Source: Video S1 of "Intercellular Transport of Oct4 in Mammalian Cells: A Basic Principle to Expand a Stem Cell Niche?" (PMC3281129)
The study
The authors culture mesenchymal stem cells from deer antler tissue (pedicle periosteum of fallow deer, growth zone of red deer), sorted for the surface marker STRO-1, and examine the long membrane extensions that link cells to one another, using immunostaining, electron microscopy and live imaging.

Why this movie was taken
It is a close-up, live view of one cell-to-cell connection between STRO-1-positive cells in culture. It is greyscale phase contrast with no fluorescent marker, so no particular protein is labelled; contrast comes from the cells themselves. Single panel, a detail of a larger field; the connection is the long dark strand crossing the frame. The cells are untransfected as far as stated; which deer species this culture came from is not stated. The caption gives one picture every 10 s, covering 360 s (the file has 39 frames). No clock is printed. Scale bar 50 µm; the "UMG" mark is a logo.

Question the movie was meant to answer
What, if anything, changes in or along the connection over these minutes, and if so where and how?

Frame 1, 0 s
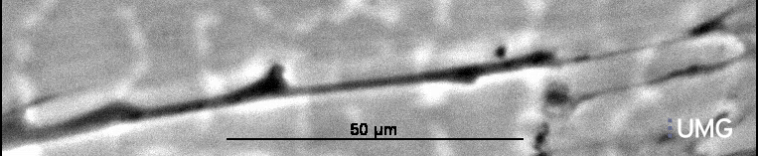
Two antler stem cells, with bodies probably lying outside this field, appear to keep in touch through a long, thin extension of membrane and cytoplasm. In other cells, such extensions are built on actin bundles, sometimes with microtubules. Motors on these tracks can carry vesicles or mitochondria, and the membrane itself can flow or bulge. Some bridges are open-ended tunnelling nanotubes that join two cytoplasms, while others are closed processes ending at a contact. Phase contrast reports thickness and density, so it cannot show which kind this is or what it contains.

At the start the connection is continuous and nearly straight over roughly 90 µm, which suggests it is under tension. It is about 1–2 µm thick along much of its length, thicker than a typical single nanotube, and tapers to a finer thread toward one end, where other slender processes run alongside. Its calibre is uneven: a dense triangular swelling rises about 4 µm to one side, with lower thickenings on either side of it along the strand. The swelling could be packed cytoplasm or cargo, a membrane protrusion, or a side branch being started or withdrawn. The following minutes test whether these swellings stay anchored, travel along the strand or change shape, and whether the bridge itself holds.

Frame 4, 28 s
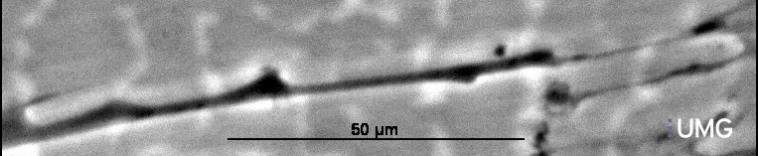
The connection moves material along its length while one swelling on its side reshapes. In the thicker part, a dense, elongated package about 3 µm long shifts roughly 2 µm toward the swelling in 28 s, about 0.07 µm/s. Smaller dense spots ahead of it barely move, so the package travels relative to the strand instead of the whole bridge sliding. It is probably packed cytoplasm or clustered organelles carried by motors or by flow; phase contrast cannot say which.

Meanwhile the side protrusion is being drawn in. Its narrow neck sinks by about 1 µm, steadily over the interval, its peak shifts some 0.6 µm toward the thicker end, and its base fills out toward the thinner stretch. A steep, peg-like projection becomes a broad triangle. Membrane and cytoplasm are therefore probably settling back into the strand, perhaps pulled by cortical actin and membrane tension, though a tilt of the protrusion in depth could contribute.

The large thickenings hold their places and the strand remains straight. Transport and local remodelling thus run side by side, and the package is still well short of the swelling.

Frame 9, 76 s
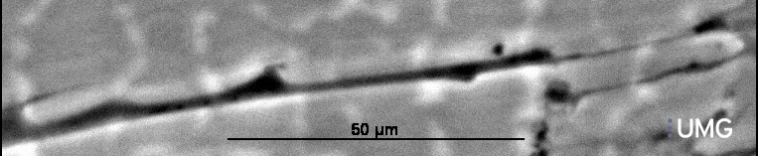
The swelling turns from retraction to putting out a new process, while the dense package keeps advancing along the thicker part of the bridge. The swelling's base stays anchored as the blunt peak narrows over about 20 s. A faint wisp appears above the peak from about 57 s, and by 76 s a thin process roughly 2–3 µm long bends from it toward the thinner end. This looks like a filopodium, probably pushed out by actin polymerising in a bundle. Most of it becomes visible within one 10 s step, which is quick for filopodial growth, so an existing process may instead have swung into focus. The settling noted before was therefore probably one phase of an active protrusion site, not its final withdrawal.

The package moves about 3 µm closer to the swelling in these 48 s, still near 0.07 µm/s. Its front and rear advance together, so it travels as a body and does not simply spread. It closes on a small dense spot that stays put in its path. A second small spot nearer the swelling has edged about 1 µm forward. Steady motion past fixed neighbours supports directed transport, by motors or by local flow, over drift of the strand.

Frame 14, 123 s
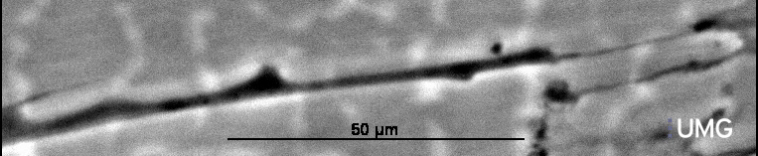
The swelling takes its new process back while the dense package in the thicker part of the bridge reaches the spot in its path. Between 76 and 95 s the roughly 2.5 µm filopodium-like extension shortens and thickens into a stub as the notch beneath it fills, and by 104 s only a blunt peak remains. That is about 0.1 µm/s, a plausible rate for filopodial retraction, in which actin bundles depolymerise or are pulled rearward and the membrane folds back into its base. The gradual merging fits reabsorption better than the process simply leaving focus, though tilting could add to it. The extension lasted only tens of seconds, perhaps as a brief probe that found nothing to hold it.

The package advances another 2–3 µm toward the swelling. Around 95–104 s it runs up to the small stationary spot and merges with it, so the travelling body becomes longer and denser. This could be two groups of organelles bunching together, or moving material piling up at a place where something is held. The movement has now persisted in one direction for two minutes, which makes transport along the strand clear, although its cargo and motor remain unknown. The bridge stays straight and unbroken.

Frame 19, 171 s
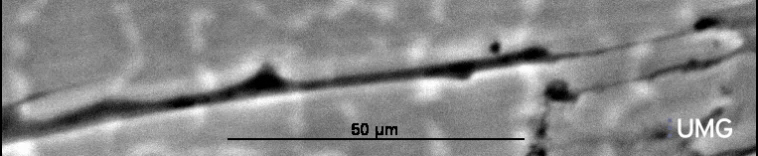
The bridge now carries traffic on both sides of the swelling, which itself stays anchored. On the thinner side, a small dense granule leaves the swelling's base as a short tongue at about 133–142 s, separates by 152 s and moves away toward the thinner end. It covers about 4 µm by 171 s, near 0.1 µm/s, and reaches a fixed denser patch of the strand. It probably holds an organelle or a group of vesicles. In nanotubes between heart cells, mitochondria move in jumps, averaging about 0.02 µm/s but peaking near 0.26 µm/s (PMC5833423), so this speed is compatible with motor transport.

On the thicker side, the large package moves another 1.7 µm until about 142 s and then almost stops, behind a small spot in front of it. Close to the swelling, another small spot backs out of its tail by about 1 µm, against the main direction, so movement is not a single uniform flow. The package has not reached the swelling, so the granule leaving on the far side cannot be this package; it may have been stored in the swelling or passed through it unseen.

The swelling's paler tip switches between blunt and pointed without growing a new process, probably membrane and cortical actin fluctuating in place.

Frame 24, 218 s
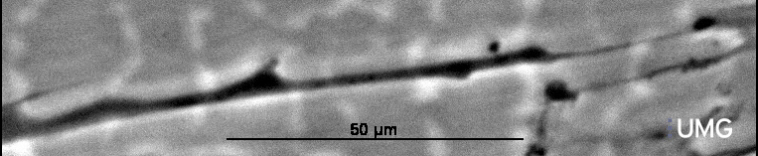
The bridge sends granules quickly down its thinner side while the swelling puts out a second filopodium-like process. The granule that left the swelling passes the fixed patch by 180 s and runs on toward the thinner end, about 10 µm in 47 s, or 0.2 µm/s. A second granule follows from about 189 s and by 218 s trails the first by some 3 µm. Both move while the strand's fixed thickenings hold still, which fits motor-driven organelle or vesicle transport, though phase contrast cannot name the cargo or the track.

On the thicker side, the large package is nearly parked, gaining only about 0.5 µm. The small spot in front of it leaves instead. It moves some 2 µm toward the swelling and fills the paler gap in its tail by about 208 s, so small pieces reach the swelling while the main package, still about 3 µm from the tail, does not.

At the swelling's peak, the paler tip wavers until 199 s, sharpens by 208 s, and by 218 s carries a blunt-ended process about 2 µm long, again leaning toward the thinner end. Repeated growth at one spot suggests a lasting site of actin assembly that probes in bouts. At least 0.2 µm/s is fast for filopodial growth, so an existing process tilting into view may contribute.

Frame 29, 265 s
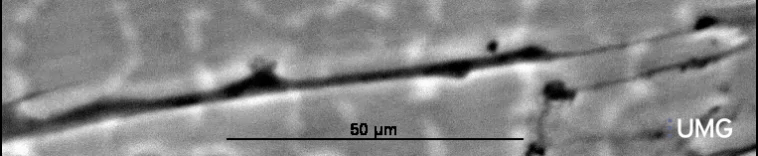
The swelling withdraws its second filopodium-like process and then, from the same peak, opens a broader and thinner protrusion. The process shortens to a stub by 227 s and is almost gone by 237 s. At 246 s two faint prongs diverge from the peak, and by 256 s they have become the darker edges of a pale fan about 5 µm wide and 2–2.5 µm high, which persists at 265 s with a slightly fuller base. The fan's low density suggests a thin membrane sheet, like a small ruffle or lamellipodium. In other cells such sheets are pushed out by branched actin, not the parallel bundles of filopodia, so this site may be switching modes of assembly, though several fine processes or a tilting fold could look alike.

On the thinner side, the two granules pause for 20–30 s, the follower just behind the leader, and then move on again; by 265 s the leader has gained about 2–2.5 µm and the follower about the same. Runs broken by pauses are typical of organelles on cytoskeletal tracks. On the thicker side the large package stays parked, while the far end of the swelling's dense tail draws in by about 1 µm, widening the pale gap between them. The small spot that joined the tail is thus probably being taken into the swelling.

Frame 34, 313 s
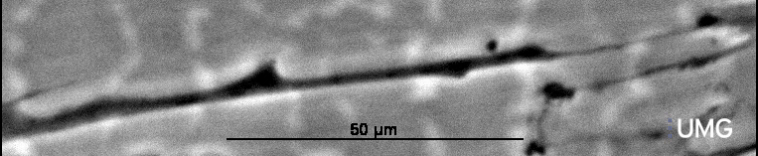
The swelling folds its thin fan back in while a further granule sets out along the thinner side of the bridge. By 275 s the fan has narrowed to one pale column about 2 µm tall, and by 284 s this carries a hooked arm pointing toward the thinner end. By 294 s a short, dense beak has replaced it, with paler material in the notch beneath. The notch fills by 303 s, leaving a solid triangle about 1 µm taller than the dense base was; it settles slightly by 313 s, with a faint stub at its tip. Actin support for the fan was therefore probably lost or rearranged within seconds. Such rapid reshaping weakens the earlier reading of a lamellipodium-like sheet in favour of a flexible fold or a few fine processes.

Along the thinner stretch, the two earlier granules come together by about 284–294 s. They then part: one reaches the edge of the next large thickening by 313 s, more than 20 µm from the swelling, and the other stays behind, though which is which is lost while they overlap. A third granule appears near the swelling at 284 s and travels about 4 µm by 313 s in the same direction. Traffic therefore recurs on this path. The large package on the thicker side makes no clear net advance.

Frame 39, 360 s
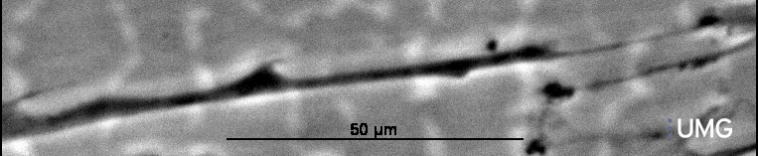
The swelling settles and then puts out a third filopodium-like process from the same peak, while granules keep moving down the thinner side. By 332 s the dense beak has sunk slightly into a lower, more symmetrical triangle, its cytoplasm probably relaxing back into the base. A faint wisp rises at 341 s, and by 351 s it is a slender process about 3 µm long. By 360 s it has swung down toward the thinner end of the bridge at similar length but fainter. Such pivoting fits a flexible actin-based process turning at its root, and shows that tilt may contribute to apparent growth and shortening in earlier bouts.

The third granule runs about 7 µm toward the thinner end in 47 s, 0.15 µm/s, and the one left behind before resumes its journey by 332–341 s, gaining about 2.5 µm. The far end of the swelling's tail draws in again by about 1 µm, which could be inward movement or a contracting base, while the large package behind it stays parked.

Over six minutes, the bridge thus carries small dense bodies mostly from its thicker toward its thinner part, in runs and pauses, past one anchored and repeatedly probing swelling. The movie does not show what they contain, or their entry into another cell.

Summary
A long, taut process appears to link two antler stem cells whose bodies probably lie outside this field. It stays continuous and almost straight for 360 s while dense material travels along it, mostly from its thicker toward its thinner part. In the thicker part, an elongated package about 3 µm long advances roughly 10 µm at 0.06–0.07 µm/s, merges with a stationary spot around 95–104 s, and nearly stops after 142 s, short of a triangular swelling. A small spot ahead of it goes on to join the swelling's tail (171–227 s). Beyond the swelling, small granules move down the thinner stretch at about 0.15–0.2 µm/s with pauses: one from about 133 s, a follower from 189 s and another from 284 s. Meanwhile the swelling itself stays anchored and remodels. It settles into a broader triangle (0–28 s), extends and withdraws filopodium-like processes (57–104 s and 208–237 s), opens a pale fan-like fold (256–265 s) that collapses into a dense beak (294–303 s), and raises a third process from 341 s. Motors on cytoskeletal tracks would probably explain the runs, and actin assembly the protrusions; neither is labelled here.

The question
The movie answers this largely. The connection changes in two ways: dense bodies move along it, and one swelling on its side reshapes repeatedly while the bridge persists. The 0, 76 and 142 s frames show the package at successive places on the thicker side; the 152, 180, 199 and 218 s frames show a granule moving away from the swelling on the thinner side. Field drift of about 1.5 µm cannot explain this, since the fixed thickenings keep their places relative to the surroundings. One granule reaches the next thickening by about 313 s, but nothing is seen entering a second cell. Phase contrast cannot show whether the bridge is open-ended, what the bodies are, or whether actin or microtubules carry them.

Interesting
1. The large package stalls for more than three minutes before the swelling, while smaller bodies move on, and granules leave on the other side. The swelling may act as a store or a sorting point, or a narrow stretch may hold back large cargo. The stall is clear; the cause is a guess. Mitochondrial, lysosomal and membrane dyes, with nocodazole or actin inhibitors, would test it. In nanotubes between heart cells, mitochondria average about 0.02 µm/s with peaks near 0.26 µm/s and depend on microtubules (PMC5833423), so the speeds here fit a range already seen in such bridges.

2. Probing recurs at one peak, and all three slender processes lean toward the thinner end, the direction in which most bodies travel. The site may hold a lasting, polarised actin-assembly centre or an early branch. The recurrence is clear; any link to the traffic is a guess. Live actin imaging in three dimensions, with Arp2/3 or formin inhibition, would test it.

3. A rounded body on a neighbouring process becomes darker and more compact, mostly between 0 and 171 s, and shifts nearly 1 µm relative to its surroundings, perhaps as cytoplasm gathers into a bead during retraction. Confidence is low, as focus could change its contrast. Membrane and cytoplasmic dyes imaged in z-stacks would distinguish these.

